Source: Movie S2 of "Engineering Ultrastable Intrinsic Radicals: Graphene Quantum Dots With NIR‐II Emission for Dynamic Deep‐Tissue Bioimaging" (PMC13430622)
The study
The authors make graphene quantum dots (GQDs) from a perylene derivative, study how they absorb and emit near-infrared light, wrap them in DSPE-mPEG micelles so they can be used in water, and test them as fluorescent imaging probes in living mice.

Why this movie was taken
It is the high-frame-rate, whole-body part of the imaging tests. A live mouse is filmed in dorsal view after injection of GQD micelles (for a related supine view the paper gives 100 µL at 1.0 mg/mL via the tail vein; the dose for this movie is not separately stated). Excitation is 808 nm, and light is collected through a 1300 nm long-pass filter, with an InGaAs camera. Single panel; cyan is a display colour, brighter meaning more detected signal. The printed clock runs from 0.0 to 12.3 s over 124 frames, about 0.1 s apart; it appears to count from injection, but this is not stated outright. No scale bar; body orientation is not labelled.

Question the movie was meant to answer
After injection, where in the body does fluorescence appear, when, and how does its distribution change over the following seconds?

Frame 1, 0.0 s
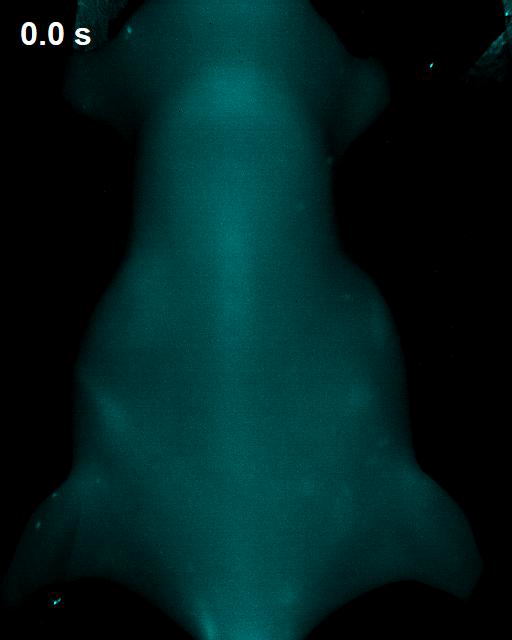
The system is the circulation of a living mouse, viewed through its back, and GQD micelles serve as a tracer for where blood carries them. If they enter by the tail vein, as in the related supine experiment, they should travel up the caudal vena cava to the right heart, through the lung capillaries to the left heart, and then out through the aorta to the organs. In mice this first pass takes only seconds, so 0.1 s frames can resolve its order. PEG-coated micelles usually stay in plasma at first; liver and spleen macrophages take them up later. Light beyond 1300 nm scatters less in tissue, though water absorbs some of it, so superficial structures and blood-rich organs should dominate.

At 0.0 s no organ or vessel stands out as filled. The trunk, probably with the head end up and hindlimbs and tail base below, gives a weak, diffuse glow, slightly stronger along the dorsal midline and in a broad patch toward the head. This is probably background: residual excitation light, weak tissue emission, or both, although a little tracer already present cannot be excluded. The brighter tail base might mark incoming tracer, but one frame cannot show this. The flank spots have no clear identity yet.

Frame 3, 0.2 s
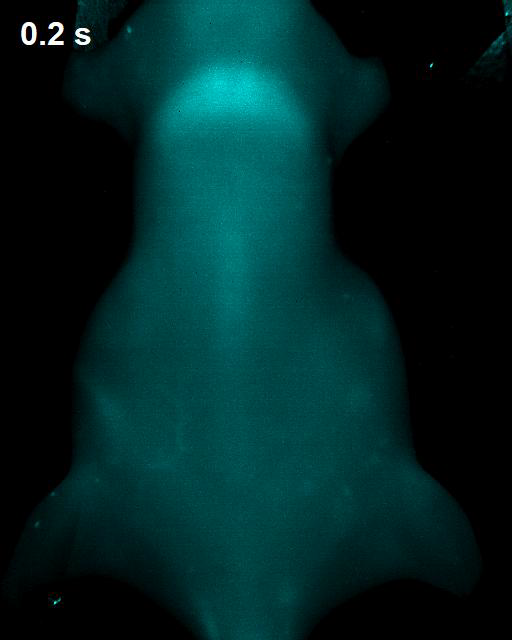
Tracer-laden blood has probably crossed the lungs and is already entering systemic arteries. At 0.1 s two broad areas of the lower chest, one on each side of the spine, brighten by about a third to a half. Their paired layout fits the lungs, whose capillaries take the whole right-heart output. At 0.2 s the stronger of the two fades by about an eighth, while a dome between the shoulders gains about 75%, the neck and dorsal midline brighten, and a fine branching vessel fills over one side of the lower back.

Because the dome rises with this vessel as the lungs lose signal, it is probably systemic tissue rather than lung. Interscapular brown fat fits, since its capillaries are densely packed (PMC5357894); shoulder muscle could contribute.

The step is surprisingly quick. Pulmonary transit in mice was measured at about 0.75 s (PMC7921594), so the printed clock may understate the time elapsed, or some tracer had reached the lungs earlier. The tail base dims by roughly a quarter, as if a bolus had moved on, although the hips dim slightly too, so lighting may contribute.

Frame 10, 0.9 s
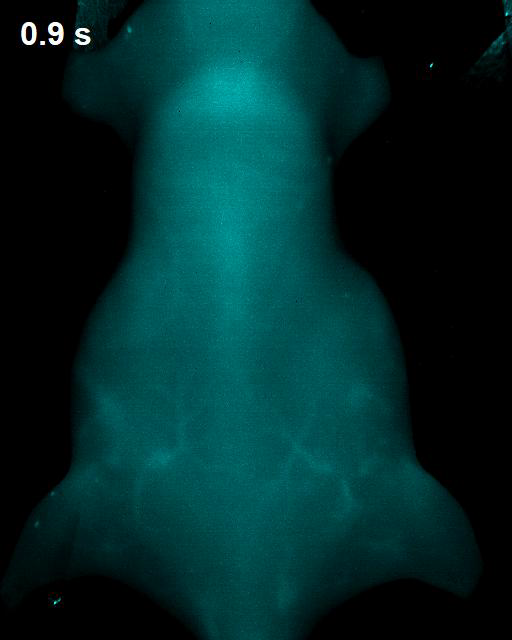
The first pass is running from arteries through organs and probably into veins. The dome between the shoulders loses about a sixth of its brightness, mostly by 0.6 s, as expected when the sharp arterial peak leaves a well-perfused tissue. The abdomen, midline and hindquarters gain more gradually.

Two rounded areas, one in each flank, stand out most against their surroundings at 0.4 s and then fade relative to them. This early, paired, transient filling fits the kidneys, which receive a large direct arterial flow. A more lateral patch just behind the ribs on one flank behaves differently: it starts to gain only after about 0.5 s, as the kidney-like area beside it declines, so it is probably another organ.

Over the lower back, the fine branches seen at 0.2 s are joined by thicker segments, one side at about 0.5 to 0.7 s and the other from about 0.7 s. On the leading side the thick segment lies just beside the line that filled first. A wide vessel filling after its fine neighbours fits a companion vein, although slow or branching arterial supply is not excluded.

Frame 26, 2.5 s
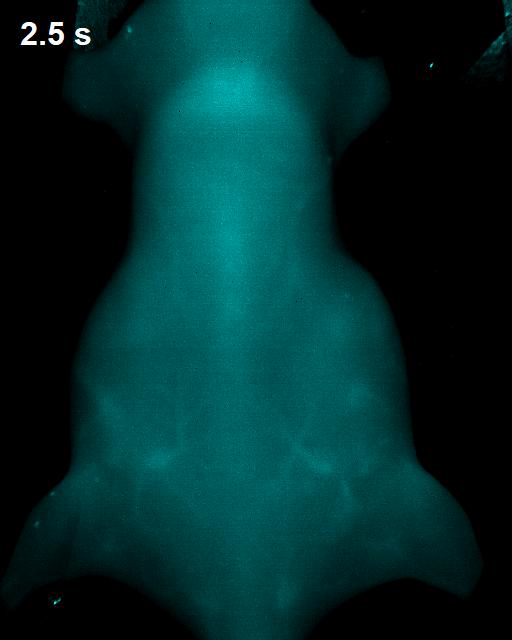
The tracer is passing from a sharp first arterial pass into a slower phase, with blood spreading it through capillaries and veins. The fine branches over the lower back and hips lose roughly a fifth to a third of their contrast as surrounding tissue fills. The thick lower back segment on the later side keeps gaining until about 1.4 s, and both thick segments then persist. Late filling and persistence fit veins better than arteries.

The clearest gain is in the diffuse patch just behind the ribs on one flank, which rises by about a quarter while the trunk gains only 4 to 8%. It keeps rising while the neighbouring kidney-like area no longer gains on its surroundings, so a kidney is unlikely. Liver, filling largely through the portal vein, or spleen could produce it; without labelled orientation I cannot choose firmly. Seconds are short for much macrophage uptake, so this is probably blood content.

The dome between the shoulders and the dorsal midline change by only 2 to 3%. The dome has settled at a level still well above its start, as expected once its vessels hold mixed blood.

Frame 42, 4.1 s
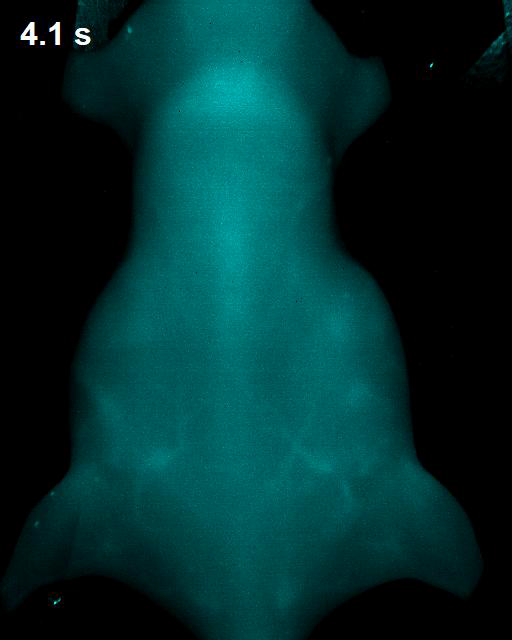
The circulation is now in a slower phase, in which tracer-carrying blood fills tissue without a new front. No new vessel appears from 2.5 to 4.1 s, and the lower back and hip vessels keep their layout, with the fine branches fading slightly further against the tissue.

Much of the apparent tissue filling is probably optical. Between about 2.6 and 3.0 s one whole side of the mouse, forelimb included, brightens by nearly a tenth while the other side gains about 3%, and a little of this is lost again at 4.1 s. Blood would not fill one half of the body along a straight lengthwise boundary, so a change in lighting or detection is likelier.

The patch behind the ribs lies on that side, but it continues to rise after the step, by about 6% from 3.0 to 4.0 s while the surrounding trunk gains about 1%. That slow rise leans toward liver, which gets most of its blood late through the portal vein; spleen remains possible. The more caudal flank spot barely changes apart from the step.

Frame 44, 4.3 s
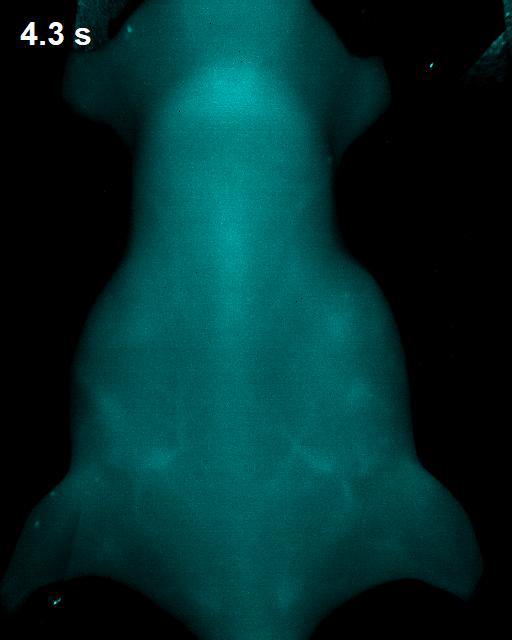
The tracer's distribution does not visibly advance over this 0.2 s: no new vessel or organ fills, the cranial dome and dorsal midline keep their pattern, and the lower back vessels hold both their position and their contrast. This fits the slow phase already described, in which blood content changes too gradually to show over two frames.

What changes is the caudal end. At 4.3 s the tail base and the rear margins of both hindlimbs brighten by roughly a tenth to a fifth, the abdomen dims by about 2%, and the outer margins of the chest brighten slightly. A bolus arriving through a tail vein should make the tail-base streak stand out, and it does not, so this is unlikely to be new tracer. A small change in posture or lighting would fit, and a breath could account for the chest margins; one frame cannot separate these.

The patch behind the ribs keeps its size and place, so it gives no test of whether it lies under the diaphragm.

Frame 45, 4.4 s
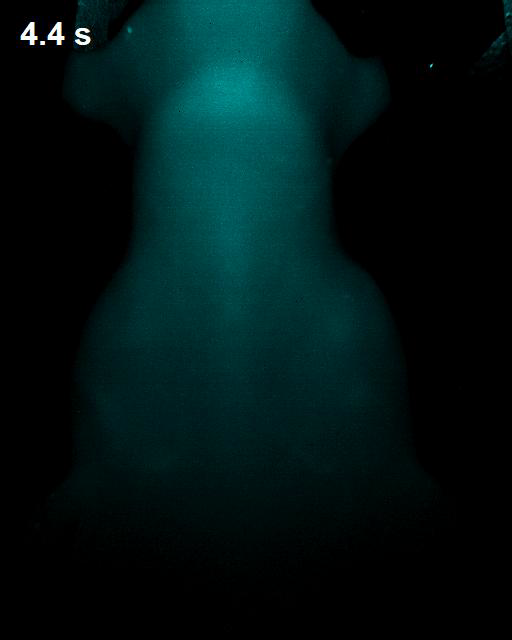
The tracer has almost certainly not left the hindquarters; this drop is probably a loss of excitation light or of detection there. Within 0.1 s the hips, hindlimbs and tail base go nearly black, the abdomen loses about 60% of its signal, and the cranial dome only about 20%. The fade follows a smooth gradient from tail to head, crossing vessels, muscle and flank organs alike. A bright spot outside the body, beside a hindlimb, disappears too, which blood flow cannot explain.

Emptying so much tissue so fast is also implausible: even arrested flow would leave tracer-filled blood in place, and PEG-coated micelles would not clear or be taken up in 0.1 s. A shifted or partly blocked 808 nm beam, or a shadow, would fit, as would a readout fault.

The thick lower back vessels, though dark, still stand about 12% above the tissue beside them, almost as at 4.3 s. If tracer had left these vessels, that contrast should have fallen. Absolute brightness, however, cannot be compared with earlier frames here.

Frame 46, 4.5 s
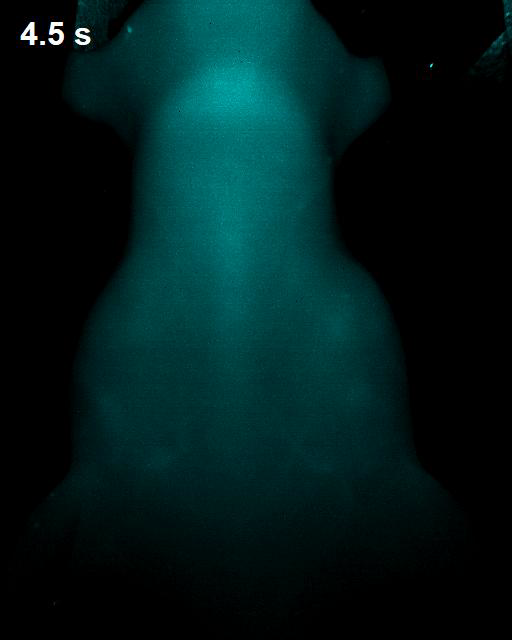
The tracer probably stayed where it was through the dimming, and the mouse is simply becoming visible again. From 4.4 to 4.5 s the chest, dorsal midline and abdomen brighten together, and the hips and hindlimb edges faintly return, while the tail base remains nearly black. Blood delivering new tracer would fill arteries before tissue, as it did before 0.9 s, but no front or newly filled vessel appears here. Objects beside the head, outside the body, brighten as well, which supports recovering excitation light or detection, as the last note proposed.

The thicker lower back vessel segments reappear faintly on both sides in their earlier layout and with about their earlier contrast, and the patch behind the ribs is again distinct on the same flank. This agrees with tracer still held in blood there. Because the tail-to-head gradient persists, regional brightness still cannot be read as blood content.

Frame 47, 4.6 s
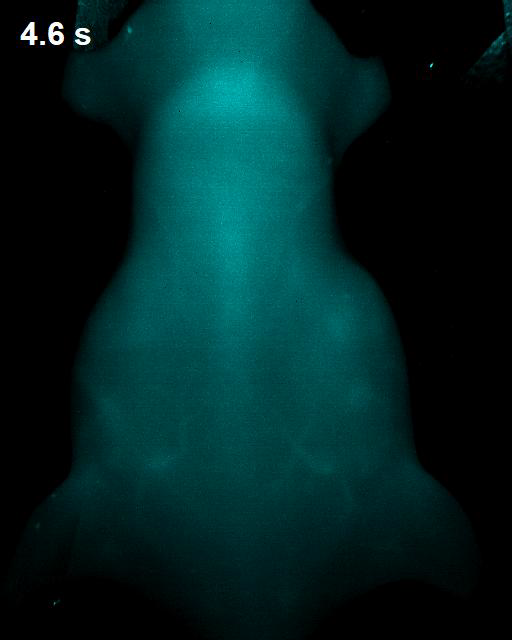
The blood of the hindquarters still holds its tracer, and the vessels there reappear as the lost light or detection continues to recover. From 4.5 to 4.6 s the back, abdomen, hips and hindlimbs brighten together, while the cranial dome, which had dimmed least, changes little. The bright spot outside the body, beside a hindlimb, also returns, so circulation cannot account for the whole rise.

The paired lower back vessels return in their earlier layout, with a fine branch toward one hip, and the two flank patches keep their places. Vessels and tissue reappear together with no front running along them, which argues against a second arterial bolus and supports retained tracer.

The vessels are easier to see than at 4.5 s, but relative to the tissue beside them their contrast is essentially unchanged. They are therefore better lit rather than fuller. The tail base remains dim, so regional blood content still cannot be compared reliably.

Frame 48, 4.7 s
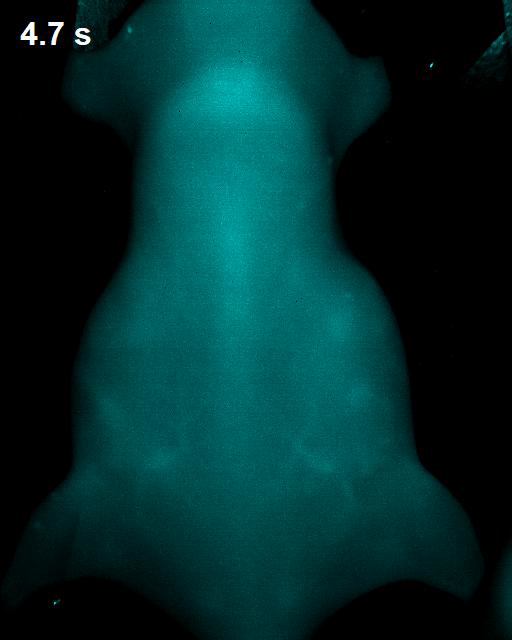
The hindquarters' blood still carries tracer, and its signal is now largely restored as the apparent loss of light or detection ends. From 4.6 to 4.7 s the hips, hindlimbs and tail base gain most, the abdomen gains less, and the cranial dome barely changes, reversing the tail-to-head dimming. No front or new branch accompanies this rise: the paired lower back vessels and both flank patches remain in place, so a second bolus is unlikely.

A soft glow also appears outside the body, beyond one hindlimb at the edge of the field. It could be a hand or other object moving out of the 808 nm beam, which would explain a shadow deepest at the tail, but its identity is unknown.

The lower back vessels keep about the contrast they had at 4.3 s, before the dimming. Their tracer content, compared with the tissue around them, has therefore not measurably changed through the disturbance.

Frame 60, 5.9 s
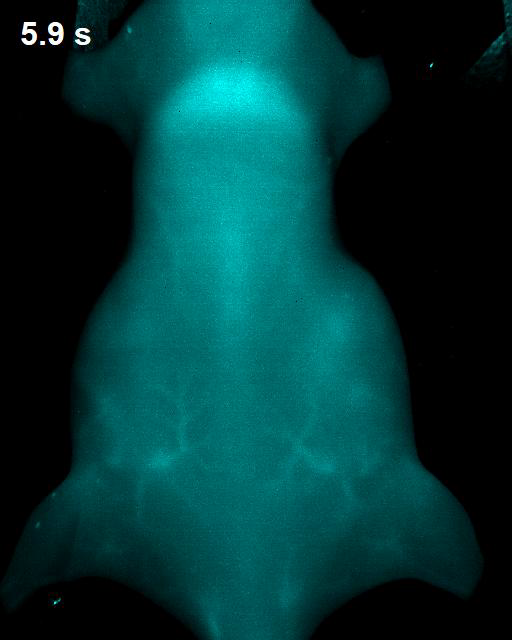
A second pulse of tracer is probably entering the circulation. The tail end first recovers fully at 4.8 s, then dims again, deepest around 5.1 to 5.3 s; the outside spot follows, so this part is optical. The next changes have the order of a bolus. At 5.6 s a streak along one side of the tail base begins to stand out against its surroundings, probably a lateral tail vein. At 5.7 s both lung areas brighten by about a sixth while the hindquarters are still dimming, which returning light cannot explain. At 5.8 s the tail end lights up again together with the outside spot, so that jump is mostly optical.

By 5.9 s the pulse appears to have reached systemic arteries. The dome between the shoulders gains about a quarter in 0.1 s and the lungs stop gaining. Fine branches over the lower back stand out more than at any time since the first pass, and the kidney-like areas in both flanks rise. The order repeats the first pass: lungs, then dome, arteries and kidneys. It again supports the dome as systemic tissue, probably brown fat, rather than lung.

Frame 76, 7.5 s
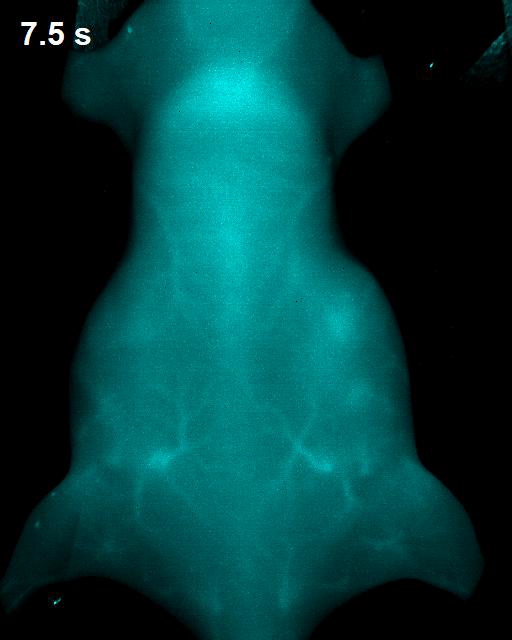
The second pulse is passing from arteries through organs and probably into veins. The kidney-like areas in both flanks peak against their surroundings at 6.0 s and then slip back, as a fast cortical first pass should. The dome between the shoulders also peaks at 6.0 s and falls slightly. Fine branches over the lower back, hips and hindlimbs stay sharp, and the thick lower back segments fill after them, one side reaching its plateau by about 6.4 s and the other by about 6.7 s, the same order as in the first pass. The bright spot outside the body barely changes, so light cannot explain this. A wide vessel that fills after fine neighbours again fits a companion vein.

The tail-base streak fades gradually, as expected when injection ends and the vein clears. Faint paired vessels along the chest wall also become clearer, perhaps thoracodorsal.

The patch behind the ribs gains most between 6.2 and 6.7 s, after the kidney-like areas have peaked, and continues more slowly. A kidney is therefore unlikely. Liver or spleen fits better. In rats the right renal artery usually arises slightly ahead of the left (PMC3967660), and here the more cranial kidney-like area lies on the patch's side, which weakly suggests the right flank and liver.

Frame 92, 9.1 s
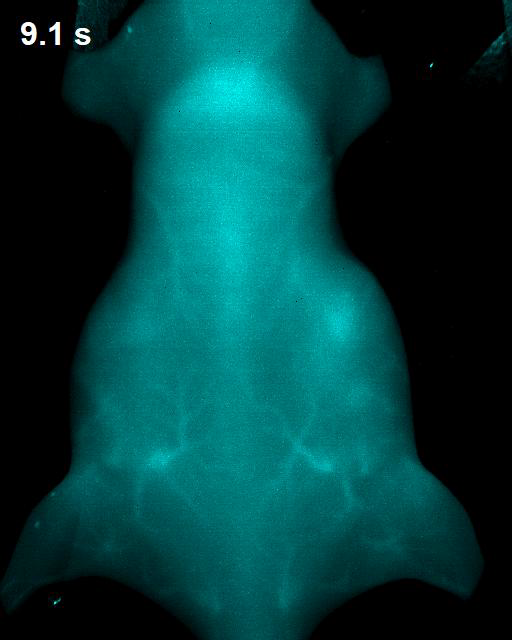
The second tracer pulse is now past its arterial peak and evening out between arteries, capillary beds and veins. From 7.5 to 9.1 s no new vessel fills. The vessels over the lower back hold nearly constant contrast, with only the branches nearest the hips fading slightly, and the chest, dorsal midline and cranial dome gain no more than about 2%. The bright spot outside the body is also steady, so changing light is an unlikely cause of what does change. Stable contrast means that blood in these vessels still carries tracer and is not being visibly cleared.

The patch behind the ribs is the exception: it brightens by about 10% and stands out more. The kidney-like areas do not gain on their surroundings at the same time, so the patch is being supplied on a slower route. Liver, with its delayed portal supply, is the leading reading; spleen, where blood percolates slowly through the red pulp, remains possible if the view is mirrored. Slow blood filling is likelier than macrophage uptake at this speed.

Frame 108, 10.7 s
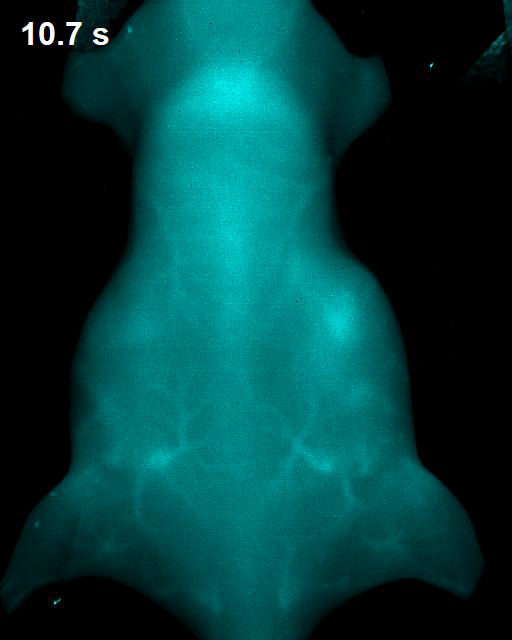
The circulation remains in the slow phase after the second pulse, with tracer probably evening out between arteries, capillary beds and veins. From 9.1 to 10.7 s no vessel newly fills, and the chest, dorsal midline and cranial dome barely change. The lower back vessels, thick and fine alike, lose about 5 to 10% of their contrast against the surrounding tissue but stay distinct, as expected while blood still carries most of the tracer.

The patch behind the ribs is the exception: its compact core brightens by a further 6% with almost no change of place. A rise that began after the kidney-like areas peaked and continues for seconds does not fit a kidney, whose fast cortical flow should peak and then fall. Liver fits, with early hepatic arterial blood followed by portal blood. So does spleen, where blood percolates slowly through the red pulp, if the view is mirrored. Early capture by macrophages in either organ could contribute, but brightness alone cannot separate that from blood content.

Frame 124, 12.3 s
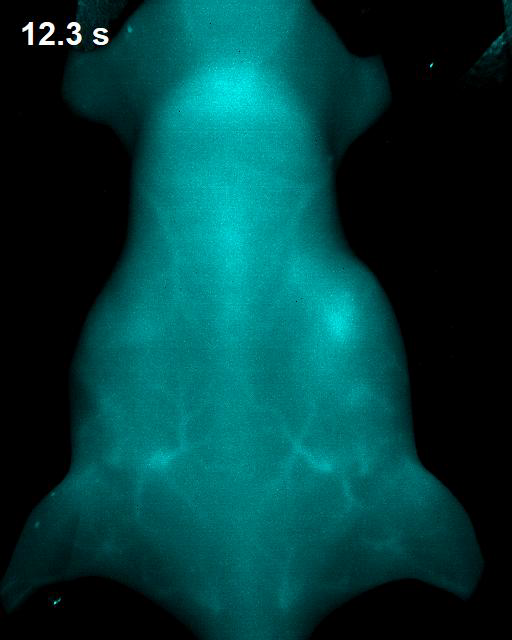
The circulation is close to a plateau, with tracer-laden blood now spread through arteries, capillary beds and veins faster than any organ visibly removes it. From 10.7 to 12.3 s no vessel newly fills or empties. The dorsal midline and cranial dome hold steady, and the lower back and hip vessels keep their layout and nearly the same contrast, as do the faint paired lines along the chest wall. The outer margins of the chest brighten and shift slightly near the end, probably a breath or small movement. This suggests that most tracer is still in blood, as expected for PEG-coated micelles, although slow leakage or uptake would be invisible over 1.6 s.

The patch behind the ribs has not reached that plateau: it gains about another 5%, nearly as much as in the previous 1.6 s, and shows no washout. The kidney-like areas stay level with their surroundings. Continued filling favours liver, or spleen if the view is mirrored. Telling blood content from macrophage capture would need minutes to hours: captured tracer should remain there while the vessels fade.

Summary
The mouse's circulation carries GQD micelles, and their fluorescence reports where tracer-laden blood goes. At 0.0 s the body glows weakly, with a brighter tail base. Both lungs brighten at 0.1 s. At 0.2 s lung signal falls while a dome between the shoulders, the midline and fine branches over the lower back fill, probably as tracer enters systemic arteries. Two kidney-like flank areas stand out at 0.4 s and then fade against their surroundings, and thicker lower back vessels, probably veins, fill from about 0.5 to 1.4 s. Fine branches then lose contrast as tissue fills.

From 4.4 to 5.8 s the tail end dims and recovers repeatedly. A bright spot outside the body dims and recovers too, so this is mainly lost light or detection. A second, stronger pulse follows, probably another push of injection: a tail-base streak at 5.6 s, lungs at 5.7 s, dome and arteries at 5.9 s, kidneys at 6.0 s, thick vessels by 6.4 to 6.7 s. After about 7.5 s most regions are nearly steady, but a patch behind the ribs keeps brightening to 12.3 s.

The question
Largely. Fluorescence appears first in the lungs (0.1 s), then between the shoulders and in fine lower back vessels (0.2 s), then most clearly in paired kidney-like areas (0.4 s) and thick lower back vessels (0.5 to 1.4 s). The patch behind the ribs follows from about 0.5 s. A second pass repeats this order (5.6 to 6.7 s), which makes it convincing. By 12.3 s vessels and tissue remain bright, with no visible clearance.

Organ names rest on position and timing, not on dissection. Optical dimming obscures 4.4 to 5.8 s, and a one-sided brightening at 2.6 to 3.0 s is probably optical too. Lungs to arteries in 0.1 to 0.2 s is faster than the roughly 0.75 s pulmonary transit measured in mice (PMC7921594), so the clock may understate real intervals; order is safer than absolute times. Regional brightness is not tracer concentration, because depth and illumination vary.

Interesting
First, the patch behind the ribs starts rising after the kidney-like areas peak and is still gaining at 12.3 s, on one side only. Liver filling through the portal vein is plausible; spleen is possible if the view is mirrored. Confidence is high for the rise and that it is not a kidney, low for liver over spleen. Record orientation, image the exposed organs, and follow for hours with and without macrophage depletion.

Second, the dome between the shoulders fills with the arteries and not with the lungs, in both passes. Interscapular brown fat, with its dense capillaries (PMC5357894), would fit. Confidence is high that it is not mainly lung, moderate for brown fat. Compare warm and cold-exposed mice, whose brown-fat blood flow should differ, and image excised tissue.

Third, the thick lower back vessels fill after the fine branches, and one side leads the other by about 0.3 s on the printed clock in both passes. Companion veins draining capillary beds of different transit time could explain this; uneven arterial supply or posture could too. Confidence is moderate: the order repeats, but in one animal. Repeat single, timed injections in several mice, repositioning each, and resolve artery and vein at higher magnification.

